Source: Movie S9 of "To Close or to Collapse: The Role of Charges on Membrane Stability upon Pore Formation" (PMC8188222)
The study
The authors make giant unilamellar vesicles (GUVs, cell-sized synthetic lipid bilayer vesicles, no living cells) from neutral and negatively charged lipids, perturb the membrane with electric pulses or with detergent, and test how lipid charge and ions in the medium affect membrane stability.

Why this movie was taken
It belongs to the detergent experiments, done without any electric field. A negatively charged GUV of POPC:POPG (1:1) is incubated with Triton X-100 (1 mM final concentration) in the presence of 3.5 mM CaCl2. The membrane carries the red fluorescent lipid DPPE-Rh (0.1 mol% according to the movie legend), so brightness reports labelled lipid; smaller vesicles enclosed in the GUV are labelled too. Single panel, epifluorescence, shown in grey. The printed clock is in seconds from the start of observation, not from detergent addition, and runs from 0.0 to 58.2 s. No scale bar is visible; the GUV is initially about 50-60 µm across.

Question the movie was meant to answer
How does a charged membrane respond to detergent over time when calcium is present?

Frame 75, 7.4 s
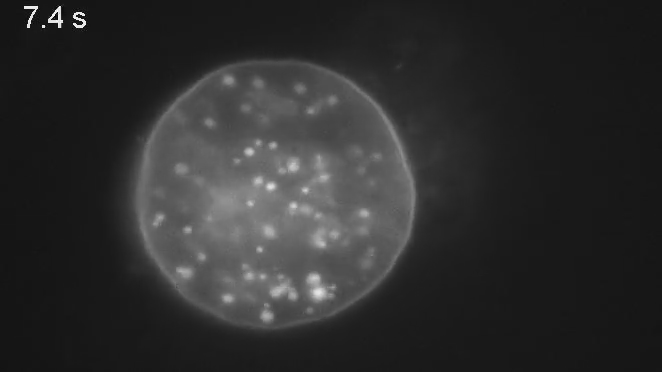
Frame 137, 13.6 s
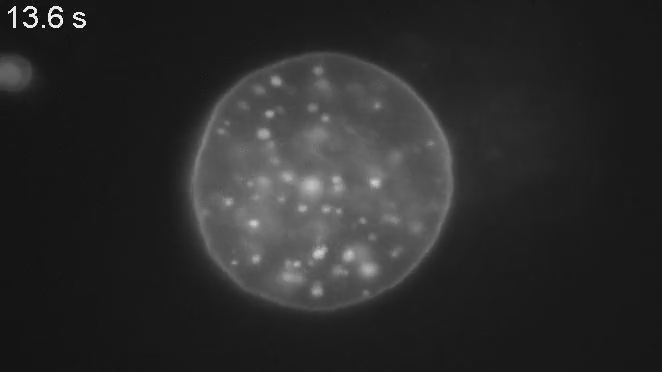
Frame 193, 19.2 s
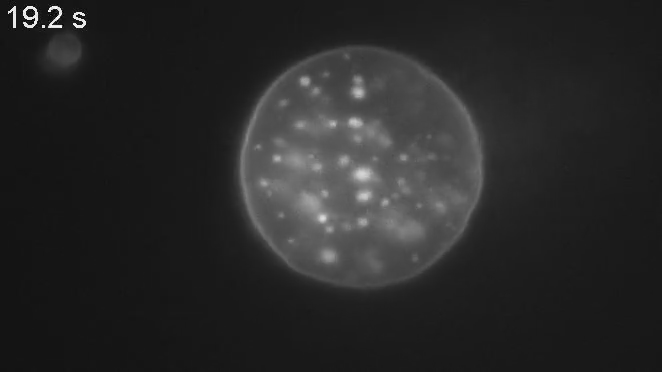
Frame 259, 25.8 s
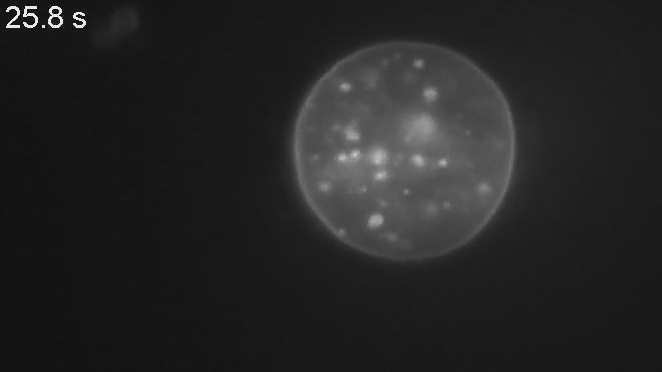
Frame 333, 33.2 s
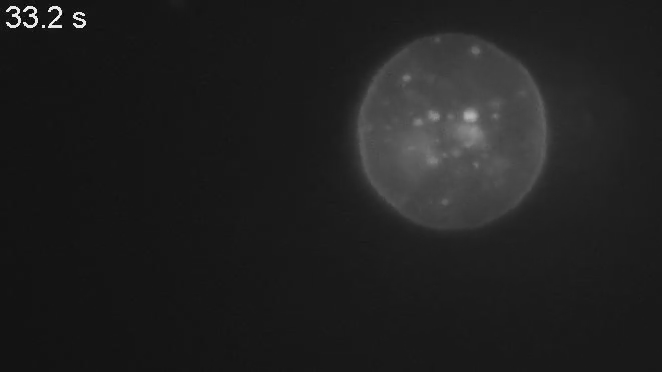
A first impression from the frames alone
A pore that narrows in proportion to the vesicle, neither closing nor running away. Seen: a label-poor patch with internal vesicles in it appears when focus leaves the equator near 15 s, and again from about 34 to 48 s on the same flank, spanning about half the blurred width each time, while the vesicle shrinks strongly. Established: edge tension normally closes pores, and pores in detergent-free GUVs reseal quickly. Inference: closure by edge tension and removal of membrane may balance, giving a nearly self-similar open shell. With so wide an opening, outflow should offer little resistance, so volume would simply follow membrane loss, which would explain why the outline stays round with only shallow flats and no tension signs. The background asks about stability but does not mention such a steady shape.

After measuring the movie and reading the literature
Hole shrinks roughly with a dissolving vesicle
In the one calcium-treated charged vesicle filmed, a large hole stays open as detergent dissolves the membrane and narrows along with the vesicle, at roughly half to 0.6 of its width, though probably a little faster than strict proportion.

The claim rests on 1 vesicle of 1, and its decisive tests, an outside dye, a 3D stack and a calcium or Triton series, cannot be run on this movie. The test that could be run went partly against strict proportion: fitting every fourth frame from 35 to 56 s without choosing any, the pore/vesicle ratio drifts down by about 0.05 per 10 s, and pore radius scales as vesicle radius to the power 1.2-1.3 rather than 1. Neighbouring frames share data, so the drift is suggested, not proved.

What is seen is a pore-like patch that neither seals nor runs away. When focus leaves the equator, a round label-poor patch appears with small vesicles in it and beyond it. In 7 of 10 time windows its radius is 0.54-0.60 of the vesicle's, while the vesicle radius falls from 85 to 48 px. Three windows read 0.40, 0.42 and 0.32; I set them aside afterwards because vesicles hid the rim or the signal was weak. Shifting the assumed centre and radius leaves 6 of 10 windows stable and shows that 48.2-49.6 s is not. Injected patches of known size were recovered mostly within 0.03, at worst 0.07 plus one miss. A pore of fixed size is excluded. At 15 s the rim is ambiguous and from 16 to 34 s it cannot be measured, so the span is about 37-54 s, not frames 34-483. The patch appears by refocusing, not by opening.

Contrast movies show other fates: closure after an electric pulse (Movie 4) and collapse in Triton without calcium (Movies 6 and 7). They differ in more than one respect and are not matched controls.

The mechanism is untested. A balance in which leak-out limits closure would need an edge tension of about 0.3-0.5 pN, against 62 pN in calcium without detergent, and predicts an exponent of 1.5 if that tension is constant. The first reader's idea that outflow offers little resistance is not shown. Loss purely at the rim would give a linear diameter; the fitted exponent is 0.82, or 0.74 later, between rim loss and constant area loss, so neither is established.

The source paper already reports this macropore as open until solubilization and marks it in Figure 5E. It is the nearest paper opened. The melittin pores in PMC3705284 open and close repeatedly instead; older surfactant work was unavailable. What is left is an approximate size ratio and shrink law for one reported event.

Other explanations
1. Rim-limited removal fixes the shape, edge tension negligible (about 20%). For: haze beyond the right flank. Against: strict self-similar rim loss predicts diameter linear in time (exponent 1), measured 0.82+/-0.03 and 0.74+/-0.05; haze also lies on the side the vesicle drifts towards; bleaching prevents measuring loss per area.

2. Membrane lost over the whole surface at accelerating relative rate, pore size incidental (about 20%). For: the shrink exponent lies between constant area loss (0.5) and rim loss (1). Against: pure constant area loss fits worse (8.4 v 2.4 px). Rising detergent could mimic any of these laws.

3. The patch is a label-poor domain or uneven illumination (about 5%). For: the deficit is only 0.05-0.12 relative to the mirror side and no dye test exists. Against: it moves and shrinks with the vesicle and vesicles emerge there.

SEPARATE MEASUREMENT QUESTION. Strict constancy or slow drift: drift favoured by a check, strict proportion not excluded given correlated frames. A pore of fixed size is excluded: it would go from 0.54 to about 0.96 as R falls from 85 to 48 px. Appearance at 15 and 34 s is refocusing, not opening.

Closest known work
Nearest, opened: PMC8188222 (source). Same vesicle, same macropore open until solubilization; also stable detergent macropores on neutral POPC for dozens of seconds, with earlier work cited that detergent lowers edge tension. Left as new: only the approximate pore/vesicle ratio over about 37-54 s, its possible slow drift, and the shrink exponent.

Opened: PMC3705284 (melittin on giant liposomes): cup-shaped liposomes with large pores, but these fluctuate and repeatedly open and close.

Not opened, abstract only: PMC9710609 (software for pore edge tension): measures micrometre pores in GUVs; nothing on dissolving vesicles in the opening shown.

Tried, not available: PMC1302739 and PMC64686, ids guessed for remembered papers on transient-pore cascades and surfactant-opened liposomes. From memory only, shrinking or surfactant-stabilised open liposomes are known; untested, and a reason to keep novelty low.

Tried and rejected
A 3D porated-sphere fit and an ellipse grid search were captured by internal vesicles and off-centre outlines; ratios 0.28-0.88 discarded. A per-column gradient finder gave 0.48 +/- 0.11 with slope +0.02 per 10 s at 35-49.5 s, noisy and lower than the final method; its positive slope disagrees with the later negative drift. Injection into in-focus frames failed. Dating pore opening from left-right brightness was abandoned: asymmetry changes gradually. Rim-limited loss as the favoured reading of a 'linear' diameter was dropped after the power-law fit. One run crashed before giving results. Not run, not possible here: outside dye, 3D stacks, calcium or Triton titration.

